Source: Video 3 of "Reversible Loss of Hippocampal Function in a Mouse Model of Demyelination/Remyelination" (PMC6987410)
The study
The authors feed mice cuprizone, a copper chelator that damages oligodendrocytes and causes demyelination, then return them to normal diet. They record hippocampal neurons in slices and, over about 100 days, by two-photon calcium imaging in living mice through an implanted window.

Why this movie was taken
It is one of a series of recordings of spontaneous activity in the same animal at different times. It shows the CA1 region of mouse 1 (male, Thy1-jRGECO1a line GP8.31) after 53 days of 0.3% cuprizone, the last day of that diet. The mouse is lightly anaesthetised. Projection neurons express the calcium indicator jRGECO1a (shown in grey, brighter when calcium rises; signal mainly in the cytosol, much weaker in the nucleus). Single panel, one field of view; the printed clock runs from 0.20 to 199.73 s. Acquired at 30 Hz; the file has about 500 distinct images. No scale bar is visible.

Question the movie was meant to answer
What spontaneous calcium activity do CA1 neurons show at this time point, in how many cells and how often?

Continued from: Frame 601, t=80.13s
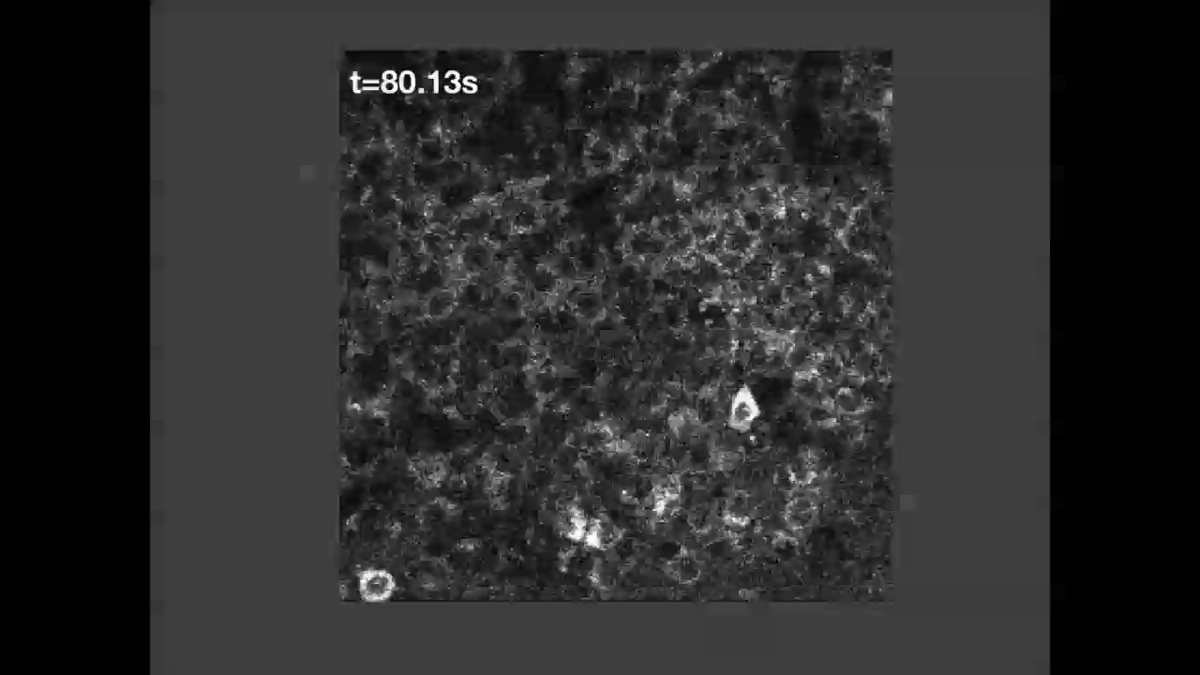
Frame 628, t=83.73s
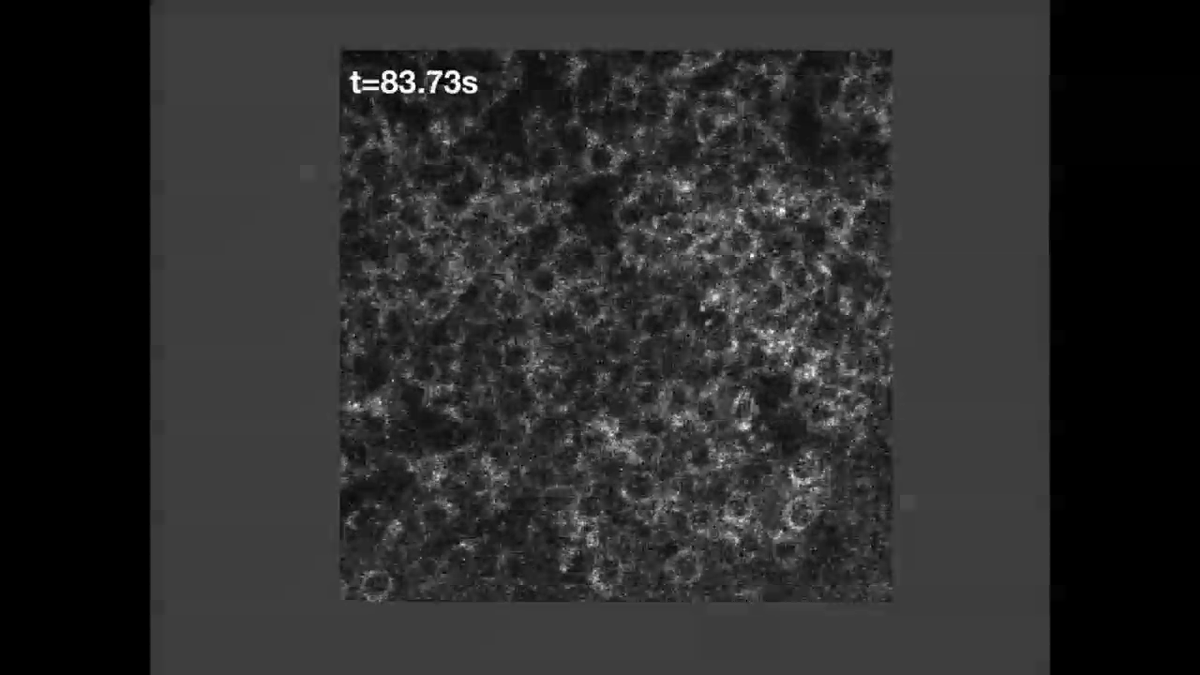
The loose cluster of CA1 activity ends within about a second and a half, and the sheet returns to near rest. The corner soma has already dimmed by 80.53 s and is only a weak ring by 81.33 s. The soma beside the gap loses most of its signal within 0.8 s, shrinking to a bright cap at the pole away from the spot and then to a faint outline. Such a fast fall gives no sign of prolonged firing; its high peak probably reflects a short burst of closely spaced spikes.

The brightest patch behaves differently: at 80.53 s it strengthens and extends into a partial ring around a dark nucleus, so it includes at least one soma, active slightly later than the corner cell. The patch touching it fades earlier, which shows that the pair are two structures. A further small patch between these cells and the gap soma peaks at 80.53 s, so recruitment reaches only one more site. The partial ring fades to a small spot by about 81.7 s and weakens further.

No strong new transient appears through 83.73 s. The weak rings that remain probably mark resting indicator in well-focused somata. This rapid, local ending argues against spreading, seizure-like activity here.

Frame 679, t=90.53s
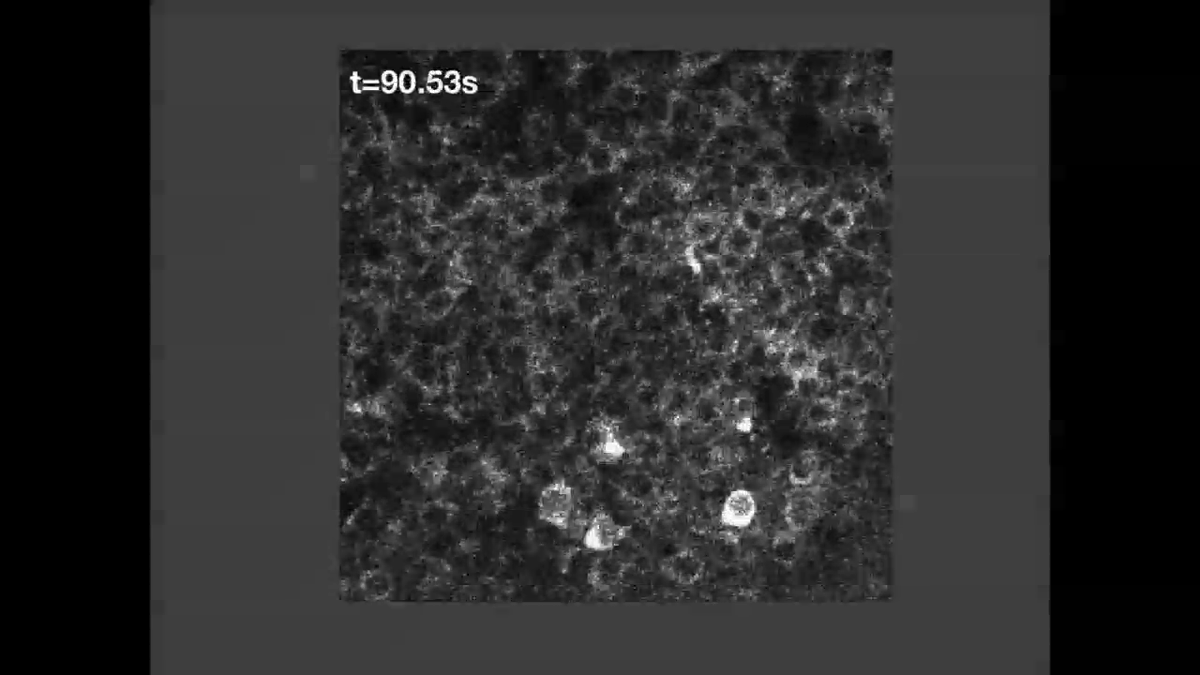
CA1 rests for most of seven seconds, then several neurons activate almost together. In the quiet spell the spot beside the gap soma is bright from 84.93 to 87.7 s while the soma stays dim, as expected if this neighbouring structure fires on its own. One soma lower in the sheet makes a modest ring at 85.33 s.

At 90.13 s only the spot has begun to rise again. By 90.53 s a soma that had been at most a weak ring is strongly bright around a darker nucleus, and three more cells in the same part of the sheet are bright: the broad, filled soma, the opening compact patch and the irregular patch. A short streak farther away, probably a dendrite or soma edge, has also brightened. Calcium therefore rose in all of these within about 0.4 s, the tightest grouping so far. It fits a brief population event reaching them together, perhaps driven from CA3, better than the slow handovers seen earlier, although without field recordings the source is a guess. Dim cells between the active ones show that recruitment is selective, with no sheet-wide discharge.

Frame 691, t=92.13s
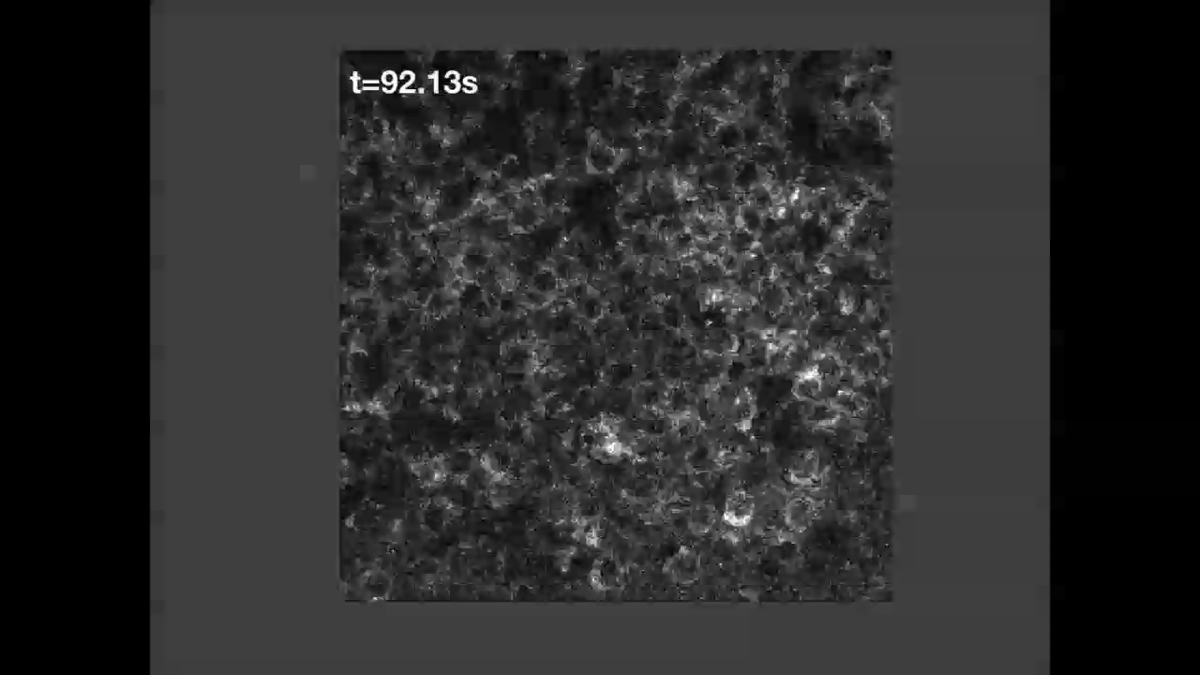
The CA1 cluster winds down cell by cell although its members rose together, which suggests that they stopped firing at different times or carried different calcium loads. The short streak is almost gone within 0.4 s. If it is a dendrite, its high surface-to-volume ratio would speed calcium extrusion, though an earlier burst would look the same. The left-most soma of the group fades next, followed by its neighbour. The spot beside the gap soma stays bright until 90.93 s, then drops, while that soma remains dim.

The strongest ring is still full at 90.93 s and shrinks to a crescent at one pole by 92.13 s, while the irregular patch near it dims late. Both probably fired slightly longer or later, or took in more calcium. Common input remains plausible for the onset, but each cell's own drive, inhibition or calcium handling must set how long its signal lasts.

By 91.73 s a soma across the dark gap forms a new ring, so recruitment continues as the others decay. Compression blurs the last view, so its fine textures say little about resting cells.

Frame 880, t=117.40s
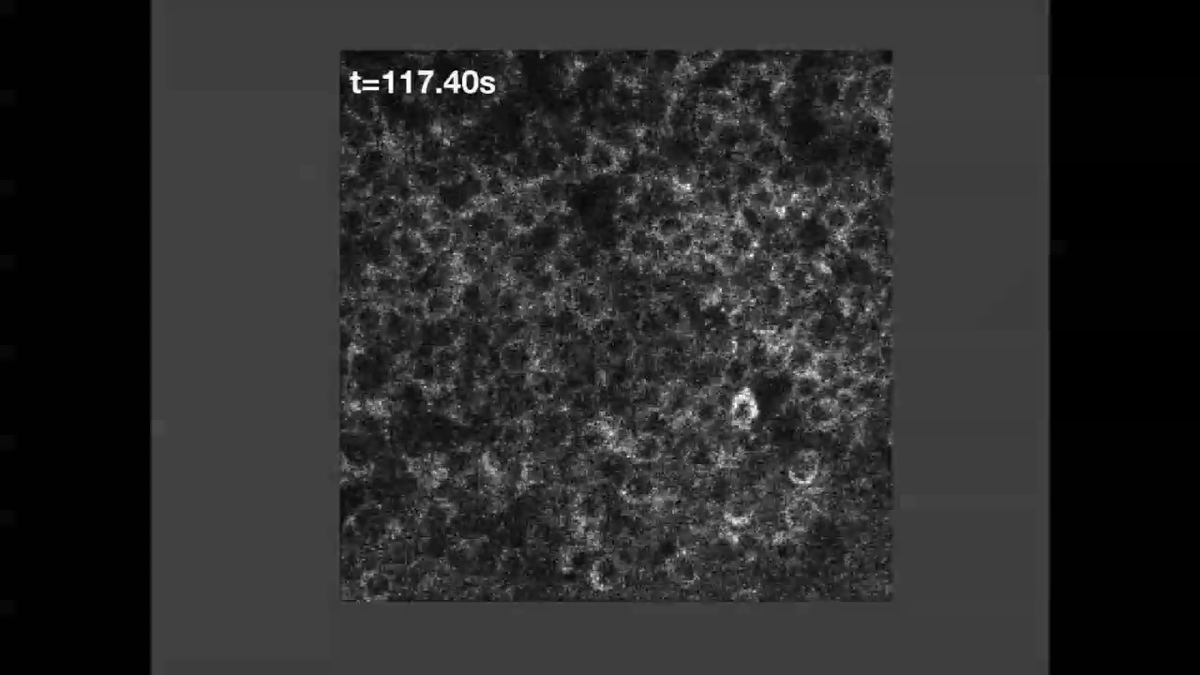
After the cluster ended, CA1 neurons fired singly or in small groups, with most of the sheet near rest. Single spots or patches brighten near 94.5 and 97.3 s. A soma that had been a faint ring beside the cluster brightens strongly by 100.53 s, a structure cut by the field edge follows at 100.93 s, and the soma that was the strongest ring at 90.5 s fires again, more weakly, at 101.73 s. These onsets spread over about 1.2 s, so this too is a loose sequence rather than one solitary event. The opening compact patch, lower in the sheet, is very bright at 109.00 s and fires weakly again near 114.6 s; it has now been active many times. All these transients fit short bursts followed by calcium clearance, though partners outside this focal plane would go unseen.

By 117.40 s the soma beside the gap is bright throughout its tapered cytosol around a dark nucleus, its clearest transient since about 80 s. It therefore remains repeatedly active, with long pauses between its stronger events. The spot touching it brightens slightly at other moments without the soma and is dark now, so that spot says nothing about this cell's firing.

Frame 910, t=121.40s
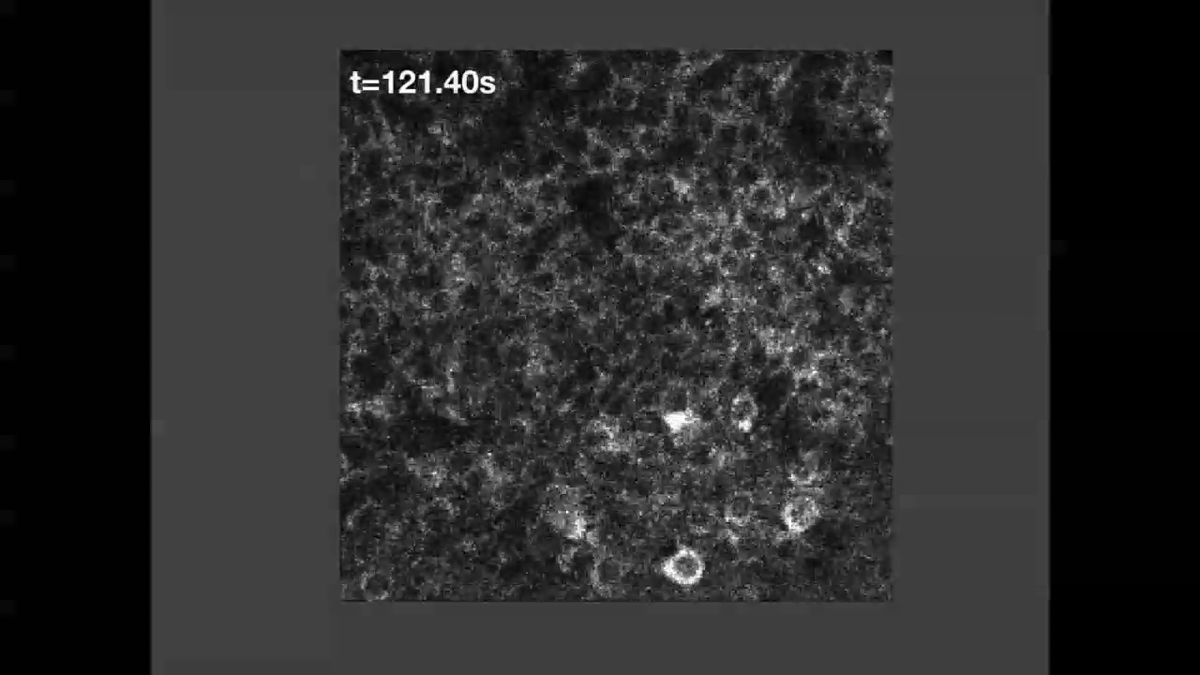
The CA1 cell beside the gap carries an unusually sustained event, and a new cluster forms as its calcium clears. Its soma rises to a peak near 118.2 s, stays above half of that peak from 117.40 to about 119.4 s and is a faint outline by 120.20 s. A plateau of about 2 s outlasts most transients seen here, so it probably fired a longer train or repeated bursts. The spot touching it stays dark at first and brightens only near 119 s. Around 119.4 s the opening patch, the tapering cell and a small spot across the field are also weakly active.

The soma active at 100.5 s, farther from the gap, becomes a strong ring by 120.60 s and is already weaker at 121.40 s. By then the bottom ring is intensely bright around its dark nucleus, a compact patch near the gap cell is strong, and the edge of the broad soma has brightened. None of these was bright at 121.00 s, so they rose within about 0.4 s, again in the part of the sheet that hosted the 90 s cluster. This supports a brief shared local input, though better focus or indicator expression there could bias detection. Most neighbours stay dim, so recruitment remains selective.

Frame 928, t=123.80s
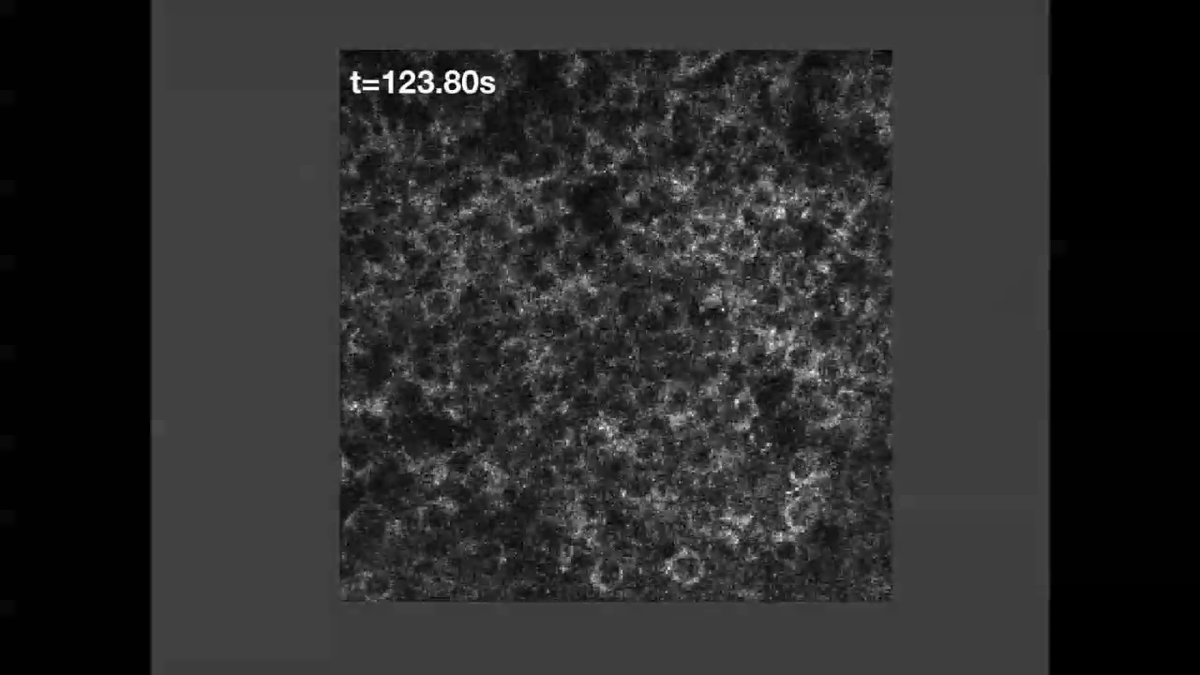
The CA1 cluster finishes within about 1.2 s, and the sheet returns to near rest with no strong new cell recruited. The compact patch falls first, losing most of its signal within 0.4 s. Over the same time the bright crescent at the edge of the broad soma strengthens, peaking near 121.80 s before fading by 122.60 s. Its calcium therefore peaked later than the patch's, so the cells share an onset but not a time course. The crescent is probably a separate cell or process touching the broad soma: the broad soma itself is only weakly raised, the crescent was bright near 72 and 80 s while that soma was dark, and it stayed dark at 90.5 s when that soma was active.

The intensely bright ring fades gradually to a weak outline by about 122.60 s and then stays there, as expected for calcium clearance after a short burst, with no sign of renewed firing. That residual outline, like the one on the earlier-active ring farther from the gap, probably reflects resting indicator in a well-focused soma. The spot beside the gap also fades without the soma brightening.

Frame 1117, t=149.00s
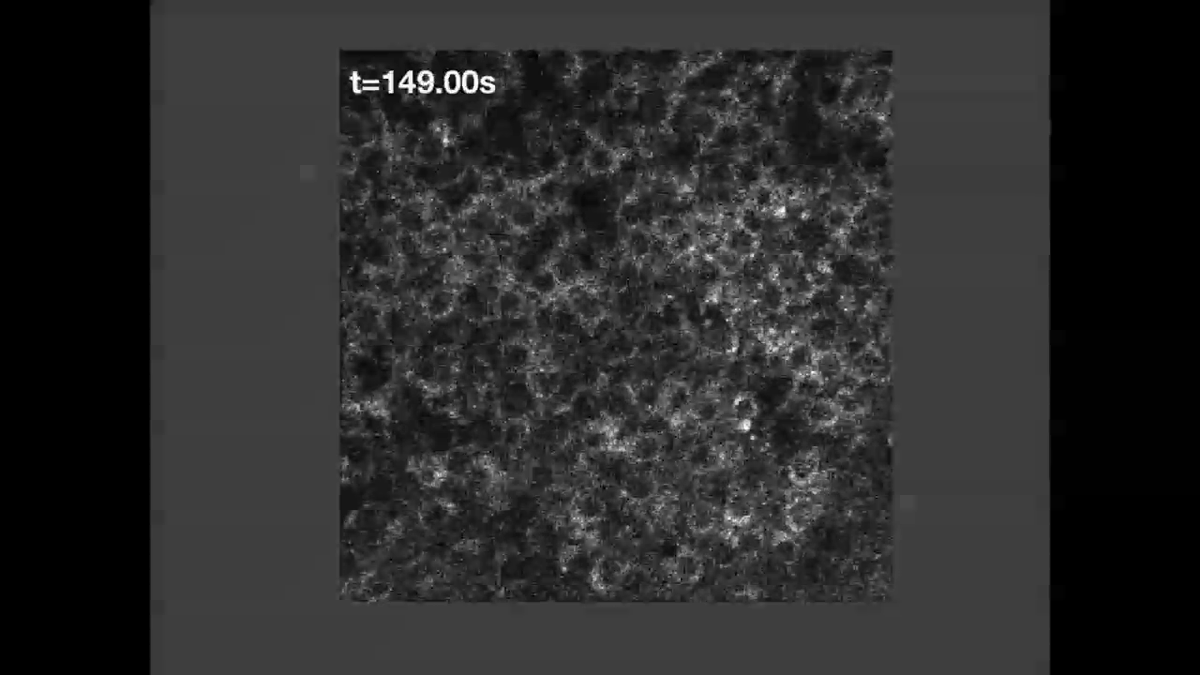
CA1 is busy through most of this interval, with many familiar cells returning in loose sequences before it quietens. The irregular patch fires at 125.4 s and a compact spot above the gap near 127 s. At 131.00 s the broad, filled soma is intensely bright, its strongest event so far, together with the bottom ring, which peaks again at 132.20 s and so probably fired two bursts. A nearby soma joins at 132.60 s, then patches near the gap cell.

A capped soma is bright at 136.20 s. At 138.20 s the soma beside the gap has a full-cytosol transient among its strongest, with the spot touching it bright too, so the two can coincide as well as fire apart; shared input is one explanation. The bottom ring makes a weaker event at 140.60 s.

The opening patch is bright at 141.4 s. From about 142 to 144.5 s the soma farther from the gap and the compact patch stay bright or reactivate, long enough to suggest repeated bursts. The tapering cell follows near 145 s and the broad soma again at 147.00 s. By 149.00 s only the spot beside the gap is bright. Repeated activation is therefore common among the active cells, against neighbours that stay dim.

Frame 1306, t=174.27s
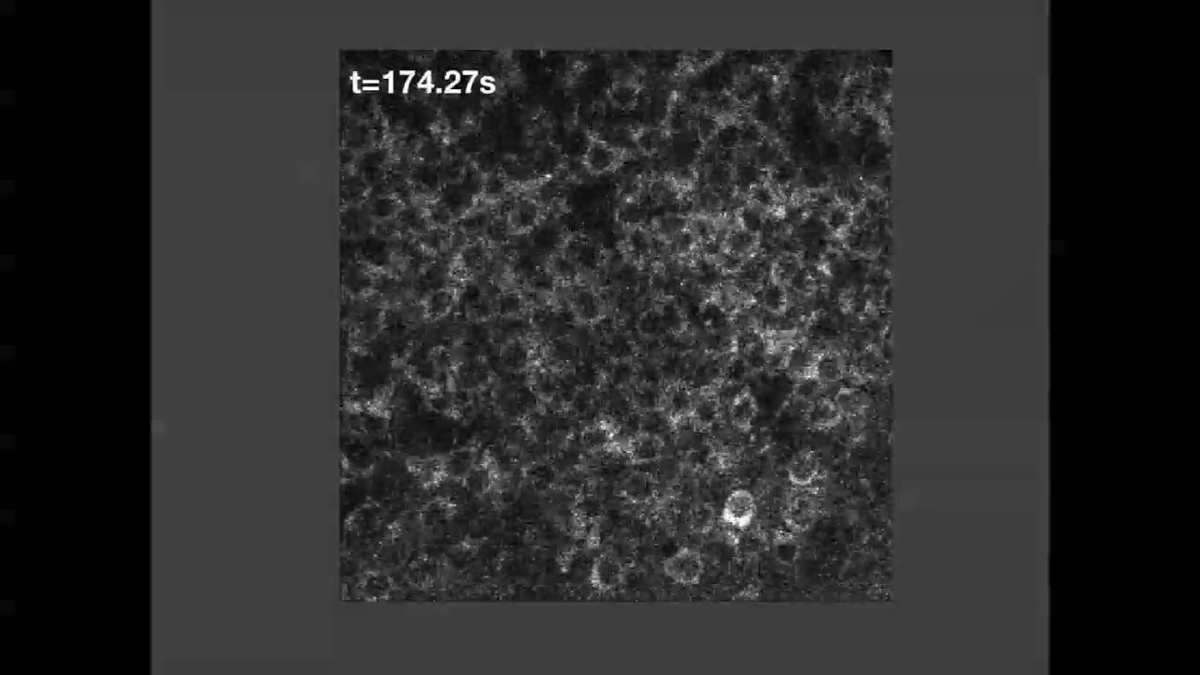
CA1 stays near rest for about five seconds, then passes activity between scattered neurons, with a clear cluster from about 159 to 164 s. After weak events in the bottom ring near 155 s and an edge structure near 158 s, a corner soma forms a ring at 159.4 s and two compact patches, both active before, are strong by 159.8 s. The spot beside the gap and an edge soma are bright at 162.27 s, and a soma near the far edge fills at 163.07 s. Onsets spread over about 4 s, so slow common drive or chance fits better than one discharge.

A second, weaker run follows: an edge cell is bright at intervals from 168.67 to about 171 s, with the irregular patch at 169.87 s and the opening patch at 170.67 s. By 174.27 s the capped soma fills brightly around its nucleus, most strongly in a cap at one pole, which probably marks where cytoplasm is thickest in this plane. Its neighbours do not brighten comparably, so this looks like a single-cell burst.

During the 162 s event the gap soma is only slightly raised while the spot is strong, which again points to a separate structure firing. A nearby crescent persists throughout, more like resting indicator than repeated bursts.

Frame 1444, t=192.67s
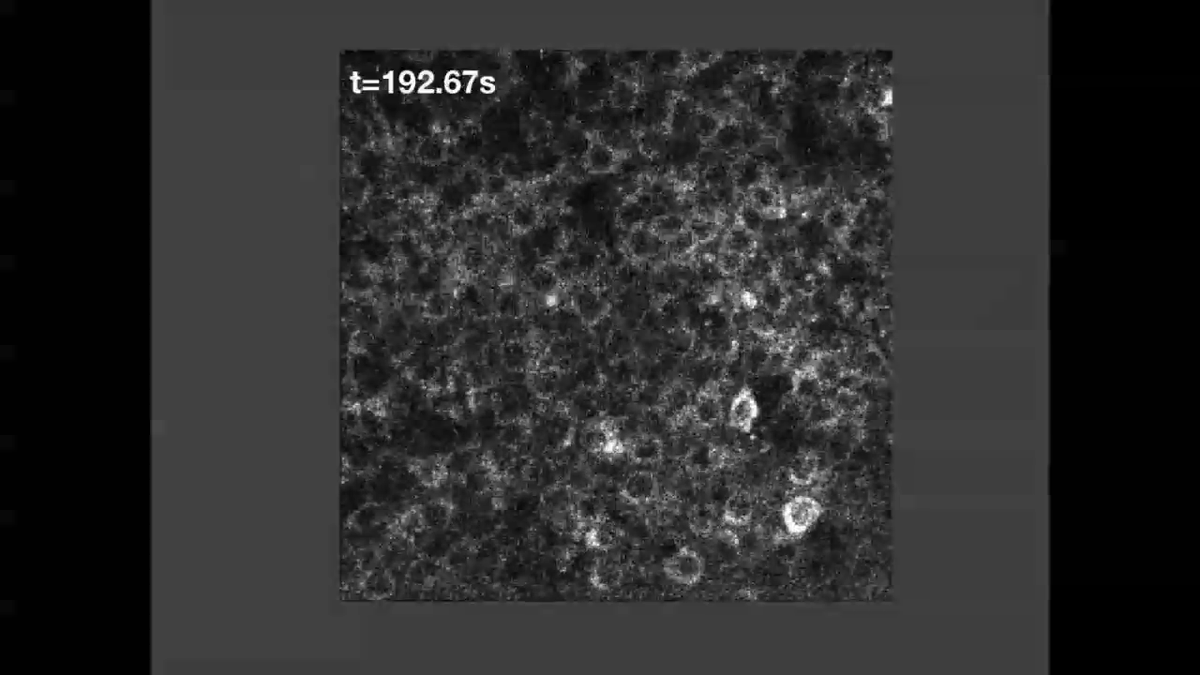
CA1 activity passes between single cells and small groups, then several widely spread cells become active together. The soma with the bright cap clears its calcium as the bottom ring brightens at 176.27 s, 2 s later, and returns to rest by 180.27 s. Sequential firing of neighbours so far apart in time gives little evidence of direct coupling. The tapering cell is bright at 182.27 s, and a soma across the field, active at 50.87 s, forms a ring at 182.67 s; the soma farther from the gap follows near 184.3 s.

A further cluster forms from 186.9 to 189 s. The spot beside the gap stays bright throughout, and around 188 s the tapering cell, a cell low in the sheet and several small patches join it, while the gap soma stays dim. The broad soma and the irregular patch then fire singly.

By 192.27 s the gap soma is bright around its whole nucleus, about 54 s after its last full-body event. By 192.67 s the soma farther from the gap is intensely bright, and compact spots and an edge structure are raised too. These six or seven sites rose within about 0.8 s, so brief shared input is plausible, but most neighbours stay dim and recruitment is still selective.

